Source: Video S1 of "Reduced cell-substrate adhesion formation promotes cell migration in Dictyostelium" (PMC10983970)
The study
The authors examine PaxillinB, the Dictyostelium discoideum homologue of the focal adhesion scaffold protein Paxillin, and test what it does in cell adhesion to the substrate and in single-cell migration.

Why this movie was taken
It is part of the basic description of where PaxillinB is found. The cells lack their own PaxillinB (paxB-) and express GFP:PaxillinB from an actin15 promoter, together with RFP:Lifeact, which marks filamentous actin. No drug is added. Cells were starved in buffer for about 4 h and filmed while migrating in a glass-bottom dish, by spinning disc confocal microscopy. Left panel: GFP:PaxillinB (grey). Middle: RFP:Lifeact (grey). Right: merge, PaxillinB green and Lifeact magenta. One image every 5 s for 10 min, played at 10 frames per second; no clock is printed, and the file contains some repeated frames. Scale bar 10 µm.

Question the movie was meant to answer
Where is PaxillinB in a migrating cell, how does its distribution compare with that of actin, and how do both change over time?

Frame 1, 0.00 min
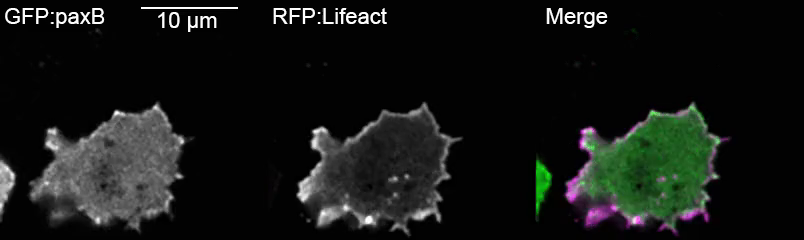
A starved *Dictyostelium* amoeba crawls by polymerising actin into pseudopods and filopodia, gripping the substrate briefly, and contracting its cortex with myosin II to free the rear. It lacks canonical integrins, yet its talin still transmits force (PMC12686525); it also has integrin-like Sib proteins and PaxillinB, a scaffold whose LIM domains help target paxillin to adhesions in animal cells. Grip weakens at least tenfold over the first 6 h of starvation (PMC4172474), so cells at this stage probably hold on loosely. Here GFP:PaxillinB replaces the missing native protein while Lifeact reports F-actin, so the movie can test whether PaxillinB simply follows actin or marks separate sites, and how long those sites last.

At this moment the cell is spread, with many short spikes and several blunter protrusions around its margin. Most PaxillinB is a diffuse cytosolic pool, excluded from round compartments that are probably vacuoles, with some enriched at the cortex. F-actin is instead concentrated in a thin cortical rim and is strongest in the protrusions on one side. One of those blunt protrusions also carries two PaxillinB spots, whereas about twenty actin puncta inside the cell lack matching PaxillinB. The close-up shows PaxillinB concentrated at a pointed corner and at the base of a filopodium whose actin-rich shaft extends beyond it. Such spots could be nascent adhesions, but one frame cannot show attachment, lifetime or direction of travel. A neighbour's edge beside the protrusions is about twice as bright for PaxillinB yet almost dark for Lifeact, so cells express the two markers very unevenly, and actin15-driven overexpression may enlarge the cytosolic pool.

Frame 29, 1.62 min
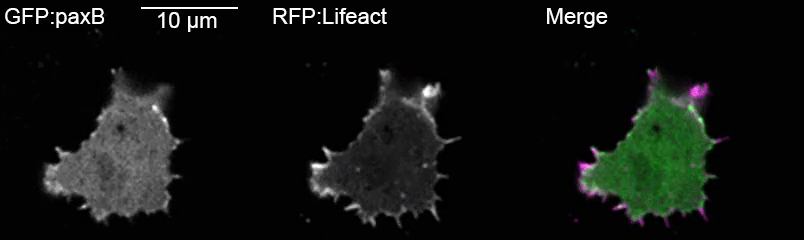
The cell extends a new pseudopod beyond a margin that PaxillinB still marks, showing that PaxillinB does not simply follow actin. Soon after 0.00 min an actin-rich bulge forms beside one of two PaxillinB-rich corners and spreads across the smooth edge between them. Lifeact brightens at the front of the bulge, while a thin PaxillinB line stays at the former margin and then fades as cytoplasm fills in behind, within about 40 s. The other corner holds PaxillinB in almost the same place throughout while the neighbouring edge remodels, as a substrate-anchored adhesion would.

The pseudopod then narrows, and actin reaches its separate tip first, at 0.52 min. A small PaxillinB spot follows about one 5 s image later and is strongest just before the arrowhead marks it. By the current frame both PaxillinB and actin at the tip have fallen to about half. The spot has lasted only about 20 s, because the movie is held still while the arrowhead is shown, so it is probably a short-lived nascent adhesion. A neighbouring protrusion is rich in actin and poor in PaxillinB; its blur suggests that it is lifted off the substrate. The internal actin puncta also dwindle without recruiting PaxillinB; they are possibly endocytic patches.

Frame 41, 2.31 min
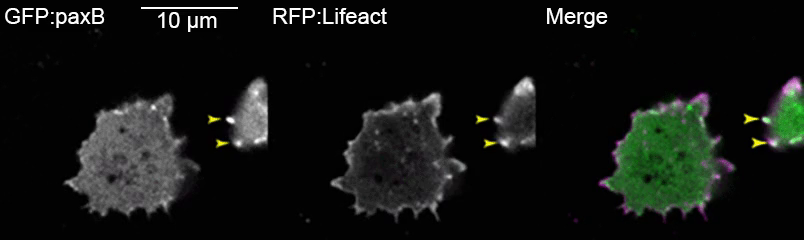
A second amoeba crawls into the field and builds new PaxillinB sites where actin protrudes first. Its front has an actin-rich rim with PaxillinB lagging behind. At the arrowheads, two small projections are mainly actin when first seen, the upper one blurred as if off the substrate; each then sharpens and gains a compact PaxillinB spot about 4 s after actin rises there. PaxillinB probably joins as the tips touch down, as in nascent adhesions, though attachment is not measured directly. A PaxillinB streak on this cell's lower flank holds its place while the front spreads past it, consistent with an anchored site.

The first cell gives up the pseudopod that carried the brief tip spot: by 1.73 min it has gone, and the spot stays put until it disappears, outlasting the tip's actin by one image. The cell also pulls in its side lobe and rounds up, its footprint shrinking from about 133 to 109 µm² within 25 s. A blurred, actin-rimmed bulge emerges between its PaxillinB-marked corners, then collapses to a small actin-rich protrusion, while PaxillinB remains along the former margin. This bulge probably never gained a firm grip. At the upper corner, new actin again advances beyond a PaxillinB spot left behind.

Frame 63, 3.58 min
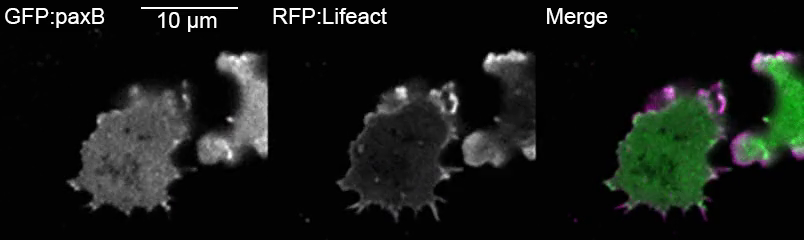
The second amoeba holds on at one small site while the rest of its edge remodels. Its upper arrowheaded PaxillinB spot stays within about 0.1 µm as the neighbouring margin withdraws into a concave edge, leaving the spot almost isolated. This strongly suggests substrate anchorage, probably with a thin or raised membrane link outside the focal plane. The spot is now about 50 s old; it has dimmed by a third and its actin has fallen by half, so it is losing material without letting go. The lower arrowheaded spot does not last: its actin fades first and its PaxillinB sinks almost to the cytosolic level by 3.53 min. Beside it, the lower tip swells rapidly into an actin-rimmed lobe, leaving a PaxillinB arc near the former margin, while another actin-rich front spreads at the top.

The first cell meanwhile protrudes at two upper corners. At one, a rounded bulge forms outside a remaining actin line, possibly a bleb, followed by actin-rich ruffles beyond a PaxillinB streak; that streak fades as cytoplasm advances. The other corner sends out a blurred, actin-rich pseudopod, probably raised, with little PaxillinB.

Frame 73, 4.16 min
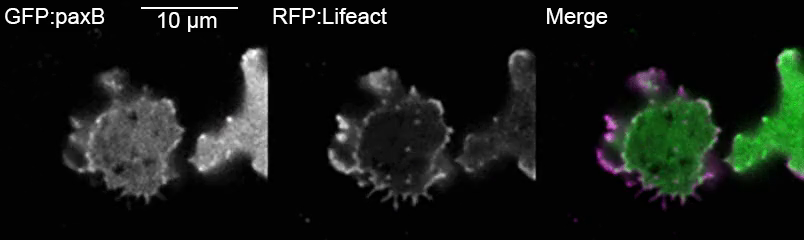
The second amoeba converts a fast actin-driven lobe into one held at discrete PaxillinB sites. The lobe's actin rim fades while compact PaxillinB spots form at its two outer corners, the upper one by about 3.76 min and the lower soon after. Both then hardly move, and the PaxillinB arc at the former margin dims. This again fits actin extending the edge first and adhesions consolidating later. The isolated spot stays put throughout and regains about a third in PaxillinB brightness while its actin falls further, as the cell body spreads back to meet it. An established site therefore seems to keep PaxillinB without much local F-actin. The top front first spreads with an actin-rich edge, then narrows as that actin thins.

The first amoeba withdraws its upper ruffles and shrinks its footprint by about a quarter, probably through cortical contraction after weak attachment. By the current frame it abruptly extends actin-rimmed lobes on its far side and a blurred upper pseudopod, probably raised. PaxillinB and actin still mark the former margin behind the lobes, which could suggest blebbing.

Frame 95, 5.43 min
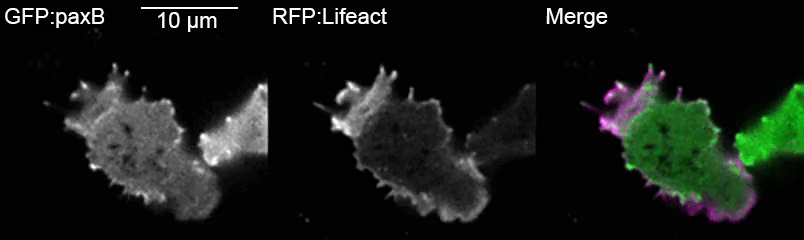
The first amoeba turns its raised upper pseudopod into a gripping one, placing PaxillinB at the tips of actin-rich spikes. The protrusion sharpens into spikes, as if touching down, and compact PaxillinB spots appear at two tips by 4.34 min and a third by 4.51 min, each about 4–9 s after actin rises there. All three arrowheaded spots still hold their places to within about 0.3 µm in the current frame, while an actin-rich sheet fills in behind and joins them to the body. Because the movie pauses at the arrowheads, the spots are only about 20–40 s old. Fixed position is consistent with anchorage. A neighbouring spike with strong actin but little PaxillinB thins to a fibre, its tip still in place, so weak PaxillinB need not mean no attachment.

On the opposite side, one far-side lobe has collapsed, but the pseudopod facing the second amoeba grows into a broad, actin-rimmed lobe. From 4.39 min it closes the gap and meets the neighbour's lower tip, with a dense actin band along the facing edge, so the two cells touch or overlap. Its PaxillinB is mostly diffuse, so this front probably advances by actin polymerisation before adhesions mature.

The second amoeba quickly withdraws its top front and loses its outer lower corner, yet two PaxillinB spots on its flank barely move, separating stable sites from the shifting edge.

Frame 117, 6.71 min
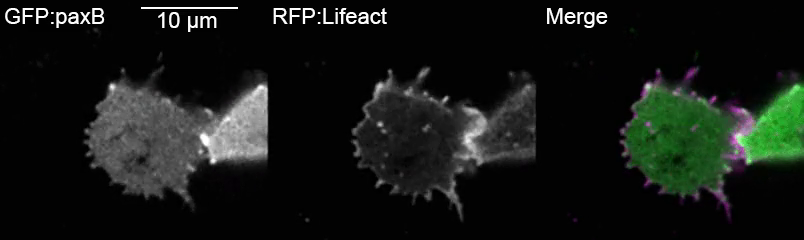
The first amoeba gives up both large pseudopods and regrips as a rounder cell. By 5.61 min its upper spikes have been withdrawn and their three PaxillinB spots lost after about 25–50 s each, so those sites gave only brief hold. The opposite lobe parts from the neighbour by 5.55 min and shrinks into an actin-rich, spiky remnant, then thin fibres, without gaining strong PaxillinB spots, consistent with weak grip and probable cortical contraction. One compact PaxillinB spot on the lower flank instead stays within about 0.1 µm for the whole interval, nearly 2 min, while fading to under half its contrast, as expected of an anchored site.

From 5.78 to 5.90 min a bulge, rich in actin from the start, again forms outside a PaxillinB-marked margin. The line keeps its place as the cell fills in behind; its actin fades first and its PaxillinB roughly 10 s later, so PaxillinB seems to linger on old cortex. Internal actin puncta also rise again without matching PaxillinB, so actin assembly alone does not recruit it.

From about 6.42 min a new actin-rich protrusion, probably the first cell's, meets the second amoeba again and curves around its tip. That tip's PaxillinB spot brightens at the contact without moving, perhaps through cell–cell engagement, though overlapping cells could add signal. The second amoeba also shows more actin puncta once contact begins.

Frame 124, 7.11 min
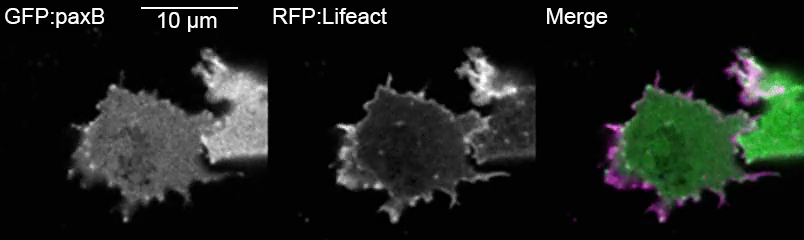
The second amoeba brings a new pseudopod down into the focal plane. Actin-rich tips appear first, seemingly detached from its body, so their connection probably arches above the substrate. They sharpen into spikes by 6.94 min, then widen and join the body as cytoplasm fills in behind. PaxillinB signal strengthens in the protrusion, but it overlaps actin broadly rather than forming clear spots, so adhesion there is uncertain.

At the contact, the first cell's actin crescent slides along its neighbour and weakens, leaving a small bulge with diffuse PaxillinB. The second amoeba's tip spot dims but keeps its place as a gap opens beside it. Overlap or engagement may therefore have boosted its brightness, but the site itself looks substrate-anchored.

The first cell also extends a blurred lower protrusion that narrows into an actin-rich fibre with little PaxillinB. From 6.94 min it pushes actin-rich lobes outward on the side away from the contact, beyond a margin still dotted with PaxillinB. This could be the start of turning away, but causation is unproven.

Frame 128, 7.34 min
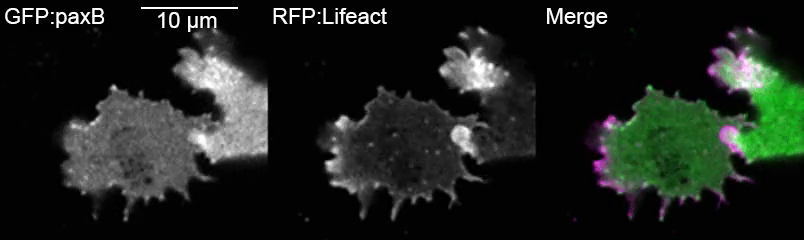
The second amoeba renews its contact with the first by building a dense actin knob at its PaxillinB-marked tip. Lifeact brightens sharply there by 7.17 min, then the focus swells into a rounded, actin-rimmed knob about 2 µm wide that presses into or overlaps the neighbour's margin. PaxillinB is also bright inside, but the signal now fills the knob, so it no longer isolates an adhesion site. Contact may trigger this actin assembly; a small pseudopod or an attempt to engulf the neighbour's edge could look the same, and both cells may contribute actin.

The same amoeba's upper pseudopod broadens into an actin-rich, lobed sheet filled with diffuse PaxillinB. From 7.28 min further actin tips appear ahead across a blurred gap, probably another raised extension touching down.

Away from the contact, the first cell's blurred lobes sharpen and fill with cytoplasm behind actin-rich edges. Its long lower fibre shortens, while a PaxillinB spot at its upper corner holds its place.

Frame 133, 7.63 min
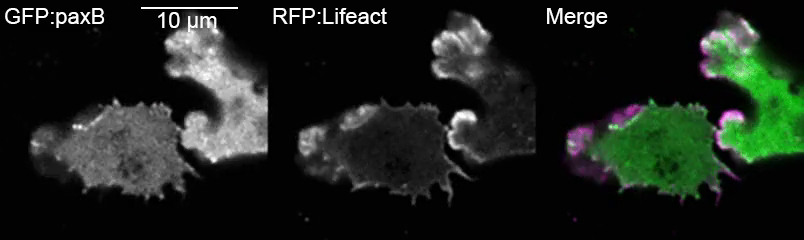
The first amoeba now moves away from its neighbour, pushing a new front out on the far side while its contact-side margin withdraws, leaving spikes and thin fibres that are probably retraction fibres. Its front advances about 3 µm, but the actin-rich tips stay blurred and joined by faint cytoplasm, so this pseudopod is probably raised. Most PaxillinB spots on it are fleeting. One, however, appears at an actin-rich tip by 7.57 min, about one image after actin brightened there, and has kept its place by the current frame. By then another actin-rich bulge also lies outside a sharp PaxillinB streak along the former upper margin.

The second amoeba turns its contact knob into a two-lobed pseudopod. Actin clears from the centre and persists as a front crescent, while PaxillinB fills the interior. Because the crescent stays with this cell as the neighbour pulls back, most of that actin is probably its own, and engulfment looks less likely. The cells are still joined at a spike.

Its upper pseudopod joins the separate tips to the body as its dense central actin patch dissolves and actin concentrates along the outer lobes. PaxillinB stays largely diffuse there, with a small spot forming by 7.57 min at one lower corner of the pseudopod.

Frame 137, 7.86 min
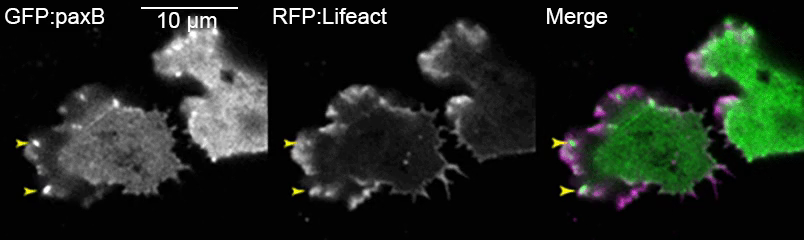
The first amoeba consolidates its leading pseudopod, placing PaxillinB at tips that actin built first. The front's blurred actin tips sharpen, probably as they touch down. By 7.80 min compact PaxillinB spots sit at two of them, and both brighten in place by the current frame (arrowheads), as nascent adhesions would. Actin is shared by tips without such spots, including the lobe growing along the lower side, so PaxillinB marks only selected sites. Cytoplasm behind remains dim, so much of the pseudopod may still arch above the substrate. Above, an actin-rimmed ruffle expands beyond the PaxillinB streak, which thins but keeps a bright corner spot. At the rear, actin-rich retraction fibres lengthen and splay.

The second amoeba absorbs its contact knob as the cleft behind it fills in. The knob's actin crescent weakens and PaxillinB lines the new margin, with a faint actin-rich bulge now outside it. On its upper pseudopod, a PaxillinB spot brightens by 7.75 min and stays put while the front advances past it, consistent with anchorage.

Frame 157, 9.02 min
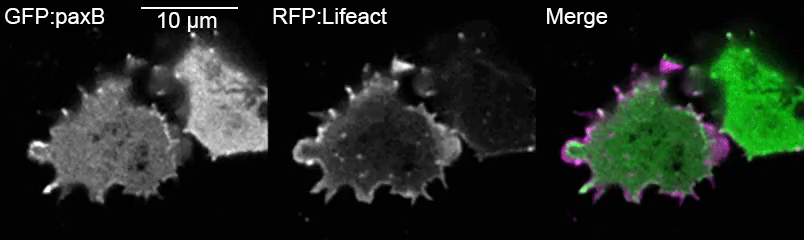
The first amoeba secures its new front: cytoplasm fills in up to the two arrowheaded PaxillinB sites, as expected if the arched pseudopod has settled onto anchored tips. Both sites have kept their places to within about 0.3 µm for roughly 40–60 s, while the edge around them was rebuilt. The upper one becomes a small lobe, with PaxillinB lining it inside an actin rim. The upper ruffles also fill in and turn spiky by the current frame. An isolated actin wedge with PaxillinB at one corner is probably this cell's raised extension touching down.

The second amoeba withdraws its upper pseudopod and contact lobe, testing its adhesions. The PaxillinB spot on that pseudopod keeps its place and becomes a corner of the retracted body, while its actin drops to less than half. Two further spots, also actin-positive, stay outside the receding top edge. A blurred remnant is probably raised.

After 8.84 min the first cell abruptly pushes an actin-rich, possibly bleb-like bulge back toward its neighbour beyond a PaxillinB-marked margin, so it has not simply turned away. Its internal actin puncta multiply, again without matching PaxillinB.

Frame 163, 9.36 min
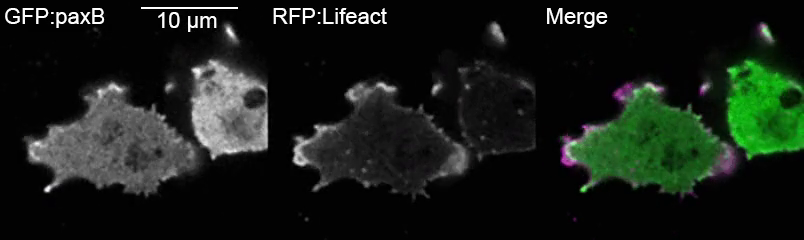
The second amoeba contracts into a rounder footprint and exposes its adhesions. As its upper margin recedes, the PaxillinB spot at its contact-side corner stays put, is left outside the edge by 9.13 min, then dims and disappears by 9.25 min, as expected of an anchored site that disassembles or releases. The two isolated top spots also vanish, while its lower corner hardly moves. A blurred extension above the cell sharpens by 9.25 min into a streak containing both PaxillinB and actin, probably another raised pseudopod touching down.

The first amoeba fills its contact bulge with cytoplasm as the old PaxillinB line fades and actin concentrates at the outer rim, then a gap opens between the cells. Its actin wedge becomes a PaxillinB-tipped spike visibly joined to the body, confirming its origin, but withdraws by 9.25 min. Most lower spikes shorten, probably through cortical contraction, yet the lower front PaxillinB spot remains at the tip of a tapering extension. Internal actin puncta dwindle, again without recruiting PaxillinB.

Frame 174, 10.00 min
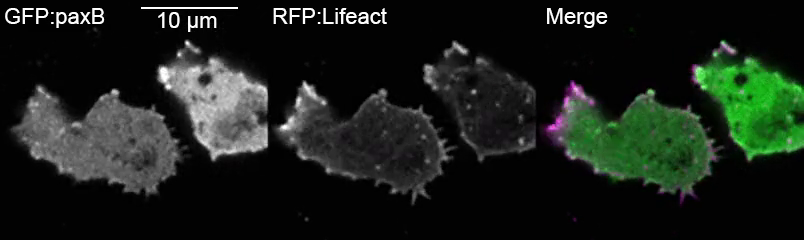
The first amoeba resolves its competing protrusions into a new front away from its neighbour. By 9.60 min its contact-side bulge collapses into a rounded, spiky rear. The lower PaxillinB-tipped extension also withdraws: after about 75 s at one place, its spot loses actin first and PaxillinB within the next 5–10 s. Actin then flares beside the old front at 9.65 min, and a blurred bulge there gains an actin rim and fills with cytoplasm into a broad, spiky pseudopod with little PaxillinB at its leading edge. A rival actin-rich lobe on the lower flank, also without clear PaxillinB spots, is gone by the current frame.

Two PaxillinB spots do not move as this happens. The one at the old tip, now more than 2 min old, is left inside the cell and fades, while the other still sits in the notch behind the pseudopod, as substrate-anchored sites would.

The second amoeba builds a PaxillinB spot on a separate extension by 9.48 min; cytoplasm then joins it to the body and the spot holds its place. Actin puncta multiply in both cells without matching PaxillinB. Actin thus marks shifting edges, while PaxillinB marks selected, probably anchored sites.

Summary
Each amoeba pushes its edge out with actin, settles some protrusions onto the substrate, builds PaxillinB spots at a few of them and withdraws the others, probably by cortical contraction. The first cell extends pseudopods beyond PaxillinB-marked margins from the start and drops one soon after its tip gained a PaxillinB spot (0.58–1.73 min). A second cell is in view by 2.31 min; its actin-driven lobe gains PaxillinB at two corners by 4.16 min. The first cell places three PaxillinB spots on an upper pseudopod by 4.51 min, yet withdraws it by 5.61 min, so having spots does not commit a front. The cells touch three times: briefly from 4.39 to 5.49 min (about 30 s), for nearly 2 min from about 6.42 min until they part by 7.86 min, and again around 9.08–9.25 min. The first cell's centre shifts about 3 µm toward the neighbour's side before the long contact and about 4 µm back afterwards, as a new front anchors at two PaxillinB sites (7.86–9.02 min). At 10.00 min it has a broad new pseudopod pointing away, with little PaxillinB at its edge, but a net displacement of only about 3 µm. The movie pauses at each arrowhead, so durations here count 5 s images.

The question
Most PaxillinB is cytosolic, with some at the cortex and in compact spots at selected protrusion tips, corners and filopodium bases (0.00, 7.86 min). Actin overlaps many spots but also fills leading rims, fibres and internal puncta; PaxillinB at those puncta barely exceeds its surroundings. Actin comes first: at eight tracked tips PaxillinB rose about 5 s later (range 2–9 s), about one image. Spots then keep their place to a few tenths of a micrometre while the edge moves. They last from about 25 s (the 0.58–1.68 min tip) through 75 s (7.80–9.42 min) to at least 3 min on the second cell's flank, and can keep PaxillinB as local actin declines. In related cells PaxillinB molecules exchange with a half-time near 2 s (PMC12505270), so the site outlives its molecules. In the study's companion movies, TIRF shows such spots stationary at the ventral surface, TalinB joins some of them, and latrunculin A removes most within about two minutes while internal actin foci remain. PaxillinB spots thus need actin assembly to form or persist but do not simply mirror F-actin. This supports substrate adhesions, though force was not measured, and this movie has mainly two cells, one focal plane and actin15-driven expression.

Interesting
1. Bulges repeatedly form outside a margin still marked by PaxillinB, which can outlast that margin's actin by roughly 10 s (5.78–6.18 min; also 4.16, 9.02 min). PaxillinB may persist on old cortex. Confidence is moderate for the lingering margin and low for blebs, since several bulges are actin-rich from their first image. A membrane marker, sub-second 3D imaging and myosin II inhibition would test this.

2. Blurred, actin-rich tips sharpen before or as PaxillinB spots appear (4.28–4.51, 7.75–7.86 min). Substrate contact may trigger recruitment. Confidence is moderate, because focus alone could reveal existing spots. Combined TIRF and interference reflection microscopy, with talin or Sib mutants, would test it.

3. The second cell builds an actin knob at its contact tip (7.17–7.34 min), with PaxillinB bright inside; the first then moves away. Contact could trigger actin assembly and repolarisation, but the first cell later pushes back toward its neighbour, and three contacts between one pair of cells leave confidence low. Many collisions, differently labelled neighbours and paxB- cells without rescue would separate contact effects from chance and test whether PaxillinB matters.

